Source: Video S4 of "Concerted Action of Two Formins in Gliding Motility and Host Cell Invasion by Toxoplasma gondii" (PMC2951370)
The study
The authors ask what two formins, proteins that nucleate actin filaments, do in the tachyzoite, the invasive stage of this parasite. They express a mutated formin FH2 domain fused to a destabilization domain (DD), so that the protein is stabilized only when the ligand Shld-1 is added.

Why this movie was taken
It is the no-Shld-1 control for the line carrying DD-F1-IR/AA (mutated FH2 domain of formin 1). Freshly released parasites in Ringer medium lie on a glass-bottom dish coated with poly-L-lysine, at 37°C. Bright field, 60x objective, no fluorescent marker, single panel. Recorded at 1.47 frames per second for 1 min 8 s and shown at 5X speed. The printed clock runs only from 0 to 13 sec, so it probably shows playback time, not real time. Scale bar 19.2 pixels, about 5 µm at the stated 0.26 µm per pixel.

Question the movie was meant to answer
Do parasites of this line, without Shld-1, move on the substrate, and if so, along what path and with what changes in body orientation?

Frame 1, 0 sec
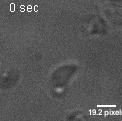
Each cell here is a Toxoplasma tachyzoite, a crescent-shaped parasite that moves without cilia or crawling protrusions. From other work, it glides by secreting adhesins from its apical end. Myosin A, anchored in the inner membrane complex, pulls on short actin filaments coupled to those adhesins and drives them rearward, so the cell advances apex first. Tachyzoite actin is mostly unpolymerized, so the motor depends on nucleators such as formins. On a flat substrate, the curved, chiral body typically produces circular gliding, helical gliding or upright twirling (PMC3906025).

Without Shld-1, the mutated FH2 domain should be degraded, leaving the endogenous formins free to work. This control therefore asks whether the line still glides normally, and along what path.

The central parasite shows its arched side, with roughly 7–8 µm of body in focus on the poly-L-lysine. Its narrower tip is probably apical and its blunter end posterior. The refractile spot at the blunt end is probably a part of the cell tilted up out of focus, so the body may not lie fully flat; a vesicle or residual material is also possible. The neighbours are only partly visible or poorly focused. One still frame cannot show whether any of them is gliding, but the central cell's posture would permit it.

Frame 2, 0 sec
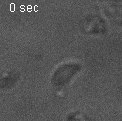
The central tachyzoite is tilting down onto the glass as it begins to move its narrow, presumably apical end forward. That tip lies about 1 µm further along the direction it was pointing, while the blunt end stays almost in place, so the cell looks slightly longer and more clearly outlined. A rigid pellicle makes true stretching unlikely, so lowering of a raised posterior is the better explanation. The refractile spot supports this: it dims and shifts about 1 µm outward from the blunt end, as the out-of-focus tip of a descending rear would. A separate vesicle or fragment beside the cell is not yet excluded.

The neighbouring parasites hold their positions, which argues against stage drift.

A short apex-first stroke by myosin A on actin would fit the tip's advance, and so would passive rocking of a cell held at one point. Less than one body length of displacement cannot separate these.

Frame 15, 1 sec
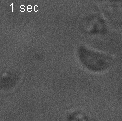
The central tachyzoite is now gliding, in a cycle that fits the helical mode. It first slides flat as a full crescent: the tip advances about 4 µm while the rear sweeps some 3 µm, turning the cell about 20° right, toward its concave side. It then rolls about its long axis within a frame interval (under a second), so that the convex flank crosses from left to right of its heading. Next the rear fades from focus while the front stays dark and sharp, and the body stands foreshortened, almost end-on, where the front had been. The rear comes down on the far side, leaving a crescent with its pointed tip turned about 125° left. The centre has moved about 8 µm in roughly 9 s at the stated frame rate.

The neighbours barely move, so flow or drift is unlikely, and passive rocking now explains the motion poorly. Sliding on one side, rolling and flipping back matches helical gliding described in wild-type tachyzoites (PMC3906025). Probably myosin A pulls adhesin-linked actin along a spiral path set by the chiral pellicle, converting rearward traction into advance plus rotation. This fits functional endogenous formins, but does not test them.

The refractile spot appears over the foreshortened cell, travels with the descending rear and vanishes when the cell is flat, so it marks the raised end rather than separate debris.

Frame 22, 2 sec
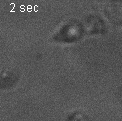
The tachyzoite completes another helical turn, led by the pointed end that stayed on the glass through the last lift, so that end is probably apical. The trailing end follows along the body's curve while the crescent stays flat, so the cell is being pulled forward rather than pivoting on an anchored rear.

The advance then slows, and the body rolls within roughly one frame interval (under a second), putting the convex flank on the opposite side. The rear next blurs and swings up off the substrate, passing close to the upper neighbour, and leaves the cell foreshortened with its pointed tip turned left to a new heading. The refractile spot is back over the body, supporting the tilt reading. Net advance is about 7–9 µm in some 5 s.

The sharp front and blurred rear suggest that the cell keeps its hold at the front while the posterior comes free. That differs from published accounts of helical gliding, in which the apical end twists up and the contact shrinks to a posterior spot (PMC9839348). Bright field shows which end is in focus, not where the cell adheres, so the contact site remains open. The stationary neighbours again exclude drift.

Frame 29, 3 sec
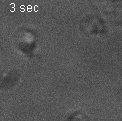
The tachyzoite repeats the cycle a third time, so this looks like sustained helical gliding rather than an isolated jerk. It settles from foreshortened to full crescent with the tip pointing away from the upper neighbour in the lead, then slides along its own curve, the posterior tracing the path of the body. Within about 1.4 s it rolls, moving the convex flank to the other side. The posterior then lifts and is carried forward while the leading end stays near the substrate, and the tip turns roughly a right angle to a new heading.

Net advance is about one body length in roughly 5 s, or 1.5–2 µm/s, within the range reported for helical gliding. Traction is probably concentrated near the apical end at each lift, as rearward-moved adhesins are released or shed.

The refractile spot lies at the rear as the cell settles, vanishes when flat and returns on lifting, so it is probably the raised posterior acting as a lens.

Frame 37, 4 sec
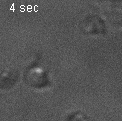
The tachyzoite makes a fourth helical turn, and the regularity suggests a motor running continuously, with the jerky look coming from the geometry of a curved body rotating against a flat surface. The parasite lowers its posterior into a full crescent and pushes its leading tip ahead. The tip then slows while the rear keeps sweeping in behind it, turning the body without shortening it. Over about 1.4 s the cell rolls, the convex flank changes sides, and the rear fades from focus while the leading end stays sharp. It finishes foreshortened, turned the other way, roughly one body length on in about 5 s.

The slowing tip and sweeping rear suggest that the front holds most of the grip before each roll, while posterior adhesions probably release. The adjacent neighbour stays put as the parasite passes, again excluding flow.

The refractile spot marks the rear during settling, but now lies at the base of a blurred trailing projection, so I would link it to the raised rear region rather than the exact posterior tip.

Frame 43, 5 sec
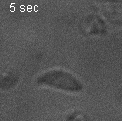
The tachyzoite enters a fifth helical cycle, and the frames cover its first half: the rear comes down, then the cell slides flat. The raised posterior swings round to the opposite side of the cell in under a second and settles behind the leading tip, laying the body out as a full crescent. The tip advances throughout, about 8 µm in roughly 4 s, then slows while the rear keeps sweeping in along the body's curve, pivoting the cell about 20°. The convex flank has not yet changed sides, so the next roll is still to come.

Because the tip keeps advancing at about 2 µm/s while the rear swings freely, traction is probably exerted near the apical end, with posterior adhesins re-engaging as the cell settles.

The refractile spot travels with the descending rear and fades as it lands, supporting its link to tilt. The blurred trailing projection disappears as the rear swings, so it was probably the raised rear itself. The faint smudge beyond its far end is a fixed mark present since the start, not something the cell left behind.

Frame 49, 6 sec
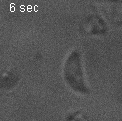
The tachyzoite completes its fifth helical cycle and begins to settle into a sixth. The roll comes first, moving the convex flank across in under a second. The posterior then lifts out of focus while the leading end stays sharp, leaving the parasite foreshortened, almost end-on, about 2 s into the interval. It lies down again on a heading roughly 120° to the left, its tip now toward the upper neighbour, which has not moved.

The convex flank has returned to the left of the heading, as before the roll. Each cycle therefore probably amounts to a full turn about the long axis: half on the substrate, half with the rear raised. That repeatable handedness fits myosin A drawing adhesins along a twisted pellicle and argues against random tumbling. Finally the tip slows as the rear sweeps in, consistent with front-biased grip.

The streak that trails the sharp front during the lift leaves nothing behind, so it is probably the defocused, lifting rear.

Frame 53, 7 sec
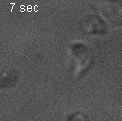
The tachyzoite carries its sixth helical cycle from the flat slide through the roll and into posterior lift. For about 1.4 s it stays a full crescent, its leading tip creeping toward the upper neighbour while the rear sweeps in along the curve. It then rolls in under a second, the convex flank crossing from left to right of the heading as in earlier cycles. Mid-body contrast is weak just after the roll while both ends stay dark, so the arched middle may be off the substrate. Within another second the rear defocuses and the body foreshortens, its front still sharp.

The tip gains only about a fifth of a body length, consistent with the front holding most of the grip while posterior adhesions release. A rigid, curved pellicle turning against glass could itself help lever the rear free. The roll comes with the neighbour still separate, so collision is an unlikely trigger. The refractile streak returns over the lifted rear, again supporting tilt.

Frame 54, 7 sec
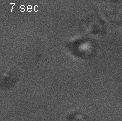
The tachyzoite swings its raised posterior around the front end, completing the lift phase of its sixth cycle and pointing itself along a new heading. The rear, which trailed behind as a blurred streak, now sits over the broad end of a foreshortened body, and the pointed tip has turned roughly a right angle, away from its approach to the upper neighbour. The streak leaves nothing behind, further evidence that it was the defocused rear.

The front stays near its previous place while the rear sweeps a wide arc, so the cell probably pivots on a small apical contact. Myosin A drawing adhesins along the twisted pellicle could supply that torque; recoil of the curved body once its rear detached could also contribute. The compact refractile spot fits a steep tilt.

The parasite is now close to its neighbour, so contact could influence this turn, but similar turns occurred in earlier cycles, favouring an intrinsic cause. The neighbours still hold position.

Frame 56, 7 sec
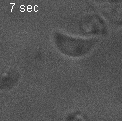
The tachyzoite opens its seventh helical cycle by lowering its rear and gliding off along the heading set by the preceding turn. Over about 1.4 s the foreshortened body unfolds into a full crescent, its rear settling beside the upper neighbour while the leading tip advances about 4 µm, some 0.4 of a body length. The tip is already moving while the rear is up, and moves about twice as fast as the rear comes down. Front contacts are therefore probably enough to drive the cell, while flattening of the body may add to the apparent advance.

The convex flank again lies to the left of the heading, as at earlier landings. That fixed handedness fits myosin A pulling along a chiral cell cortex, and makes deflection by the neighbour an unnecessary explanation for the turn. Passing so close neither stalls the parasite nor displaces the neighbour.

The refractile spot shifts from mid-body to the descending rear, then vanishes once the cell is flat, further supporting its link to the raised posterior.

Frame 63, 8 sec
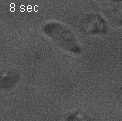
The tachyzoite takes its seventh cycle from flat slide to roll, this time clear of its neighbour. The flat phase is unusually long, about 4 s against 1–3 s in the preceding cycles, and the cell almost halts midway through it. Over the first 1.4 s or so the leading tip makes most of its advance, then it creeps, gaining only about a quarter of a body length in all. The rear keeps sweeping in along the body's curve for nearly half a body length, turning the cell about 20° toward its concave side. This again suggests that the front holds while posterior adhesions slide or release.

The concave flank straightens just before the roll, so rotation probably builds gradually. Then, in under a second, the convex flank crosses from left to right of the heading. Both ends stay dark while the mid-body pales, fitting an arched middle held off the glass; the posterior has not yet visibly lifted.

With nothing touching the tip, the roll fits an intrinsic product of myosin A traction along a chiral, stiff cortex. The longer wait probably reflects slower traction or slower release of the rear. The neighbours hold position.

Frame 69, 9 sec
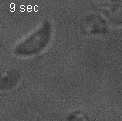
The tachyzoite completes its seventh helical cycle by lifting and swinging its rear, then starts an eighth. The posterior defocuses into a streak while the front stays sharp. The cell foreshortens, and the refractile spot then jumps from one side of the body to the other in under a second as the rear sweeps round. It settles into a full crescent about 90° to the left of the old heading, convex flank again on the left.

The leading tip does not pause as a fixed pivot, as I suggested for the previous lift: it creeps forward throughout and moves fastest as the rear comes down, about 0.9 body length in 4 s. Front adhesins are therefore probably still being drawn rearward by myosin A while the posterior is free.

Once flat, the cell begins turning slightly right, toward its concave side. Left swing and right slide partly offset each other, as expected for a corkscrew path rather than a circle. No neighbour is touched, supporting an intrinsic turn.

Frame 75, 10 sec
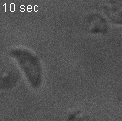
The tachyzoite finishes its eighth helical cycle with a roll, lift and swing lasting about 2.5 s, then glides into a ninth. The roll is caught partway: within one frame interval the crescent becomes a nearly symmetrical spindle, dark at both ends and pale in the middle. Its curve has probably turned out of the plane of the glass, lifting the arched middle and storing leverage to free the rear. The posterior then defocuses into a bright streak and swings to the opposite side, and the body lands about 90° left of its old heading, convex flank again on the left.

The tip barely moves during the roll, accelerates as the rear swings and lands, then slows while the cell turns toward its concave side, advancing about 0.9 body length in all. Myosin A probably keeps pulling through front adhesins while the rear is free.

The turn begins before the body skirts the lower-left neighbour, which stays put, so contact is an unlikely trigger.

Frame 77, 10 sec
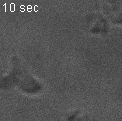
The tachyzoite rolls through the middle of its ninth helical cycle, and its posterior is beginning to lift. Its concave flank first bulges out, turning the crescent into a nearly symmetrical spindle with dark ends and a paler middle. In the next 0.7 s the curve reappears reversed, with the convex flank crossing from left to right of the heading. This second spindle supports the reading that the bend swings out of the plane of the glass as the stiff body rotates.

The leading tip stays dark and advances only about a tenth of a body length, while the rear pales and blurs. Front adhesins therefore probably keep their grip as posterior contacts let go, with myosin A traction along the chiral cortex supplying the rotation.

The roll brings the body up against, or partly over, the lower-left neighbour, whose refractile spot stays put. Contact may now occur, but rotation had begun while a clear gap remained, so it is an unlikely trigger.

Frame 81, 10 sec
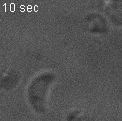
The tachyzoite completes the ninth cycle's lift and swing and lands to begin a tenth. Within about 0.7 s it stands almost end-on: its outline is nearly round, with the refractile spot beside a dark front edge. The spot then passes to the opposite side and follows the descending rear, and by about 2.7 s the cell lies as a full crescent, turned roughly 130° left with its convex flank again on the left.

The cell passes straight through the upright posture, so this is a phase of helical gliding, not sustained twirling. The tip advances about half a body length, mostly as the rear swings and starts to settle, so myosin A probably keeps pulling through front adhesins while the posterior is free.

The body leaves the lower-left neighbour unmoved and makes its usual turn; any contact was therefore weak or irrelevant. The streak leaves no residue, again fitting a defocused rear. The farthest upper-right parasite is also changing: its outline beside the nearer neighbour sharpens and darkens through the interval, and a refractile spot appears at its edge in the last second. It is probably tilting or entering the field, though cropping hides most of it.

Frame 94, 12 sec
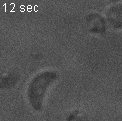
The central tachyzoite lands, makes a small final adjustment and then stops. In the first second or so its rear draws in about 1 µm toward the concave side and the tip creeps forward. For the remaining 7 s or so, longer than most earlier whole cycles, it stays a flat crescent that neither advances, rolls nor lifts its rear. My suggestion of a continuously running motor was therefore too strong.

From other work, the formin 1-driven actin flux that powers gliding is triggered by calcium and PKG signalling (PMC6372287). Signalling, adhesin supply or motor activity may have dropped, or posterior adhesins may be gripping the poly-L-lysine too firmly to release; these frames cannot separate them.

Meanwhile the farthest upper-right parasite is clearly active: its refractile spot travels about 6 µm along its side, brightens and vanishes as a flatter, haloed outline appears. By analogy this is probably a raised posterior swinging round and settling, although cropping hides the rest of the cell. The pause is thus specific to the central cell rather than a shared change in conditions.

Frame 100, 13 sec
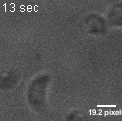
The central tachyzoite stays paused for another 3.4 s or so, then changes posture within one frame interval as the movie ends. During the pause it lies flat without advancing, rolling or lifting, making the stop roughly 11 s long. In the last frame the presumably apical end shifts about 2 µm sideways and slightly back, the posterior pales and blurs, and the body turns roughly 20° about its middle.

The neighbours stay as sharp as before, so the paler rear is not a general loss of focus. The posture closely resembles the one just before the cell landed, with its rear still partly raised, so the rear has probably lifted again and the motor may be re-engaging. Unlike earlier cycles, however, the convex flank has not crossed and the front slips instead of holding. Partial release of front adhesins, letting the stiff body rock back, would also explain this, and one frame cannot separate them.

Overall, without Shld-1 this parasite glided helically for nine cycles, with alternating roll and rear lift, then paused. This shows the line can glide; what the mutated FH2 domain does requires the Shld-1 comparison.

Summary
A tachyzoite glides when, from other work, myosin A pulls short actin filaments coupled to secreted adhesins rearward, driving the cell apex first. Its stiff, curved body turns this pull into rotation. At clock 0 sec (about 5 s of real time per clock second), the central parasite lowered its rear and shifted its tip, then began nine helical cycles. Six lasted about 5.4 s of real time, and the others 4–9 s.

In each cycle it slid as a flat crescent while curving right, then rolled in about a second or less, so that the convex flank crossed from left to right of its heading. It lifted its rear, swung it round the front and landed on a new heading, with its tip 6–10 µm further on. These cycles carried it round nearly two anticlockwise loops: past the upper neighbour (2 sec), the lower-left one (4 sec), the upper one again (7 sec) and back to the lower-left one (10 sec). It then landed and lay still for roughly 11 s real time, before shifting in the last frame. Most neighbours hardly moved, which excludes flow.

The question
For one parasite, the movie answers clearly: without Shld-1 it moves, by helical gliding at roughly 1–2 µm/s. Foreshortened, rear-raised postures (3 and 7 sec) alternate with flat crescents (10 sec), and intermediate frames show the rolls and swings. The path is not straight: each landing turns the heading about 70–135° left, partly offset by some 10–25° of rightward curving during most slides. The cell therefore travelled several body lengths yet ended only about 7 µm from its start (0 versus 13 sec).

For the line, the answer is partial. One cell was followed fully, most neighbours stayed put, and a cropped one became active only late. In the companion recording with Shld-1, a parasite of the same line tilted and swung but stayed within about a body length of its start. That contrast fits a block by the mutated domain, but one cell per condition cannot establish it; frequency and speed need counts.

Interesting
1. The front stays in focus and usually keeps advancing while the rear is raised and swinging. Published accounts instead describe the apical end lifting (PMC3906025), with contact ending as a posterior spot (PMC9839348). I am confident that the trailing end defocuses here, but less so that the grip is apical, because bright field does not show contacts. Interference reflection or traction force microscopy could map the grip through a cycle.

2. The parasite stops after nine cycles while a farther parasite becomes active. The pause is therefore cell-specific, which I hold fairly confidently; its cause is a guess. Falling calcium, reduced adhesin secretion or over-firm rear attachment could each explain it. A calcium reporter imaged during gliding, with different coatings or a calcium ionophore, would help separate these.

3. Each landing restores the convex flank to the left, and each slide curves right, matching the left-side, clockwise-arc start described for helical gliding (PMC3906025). Body chirality may set this handedness, while a flat surface bends the corkscrew into loops. I am confident of the handedness here, less so of its cause. Three-dimensional tracking of many parasites in gel and on glass would test it.

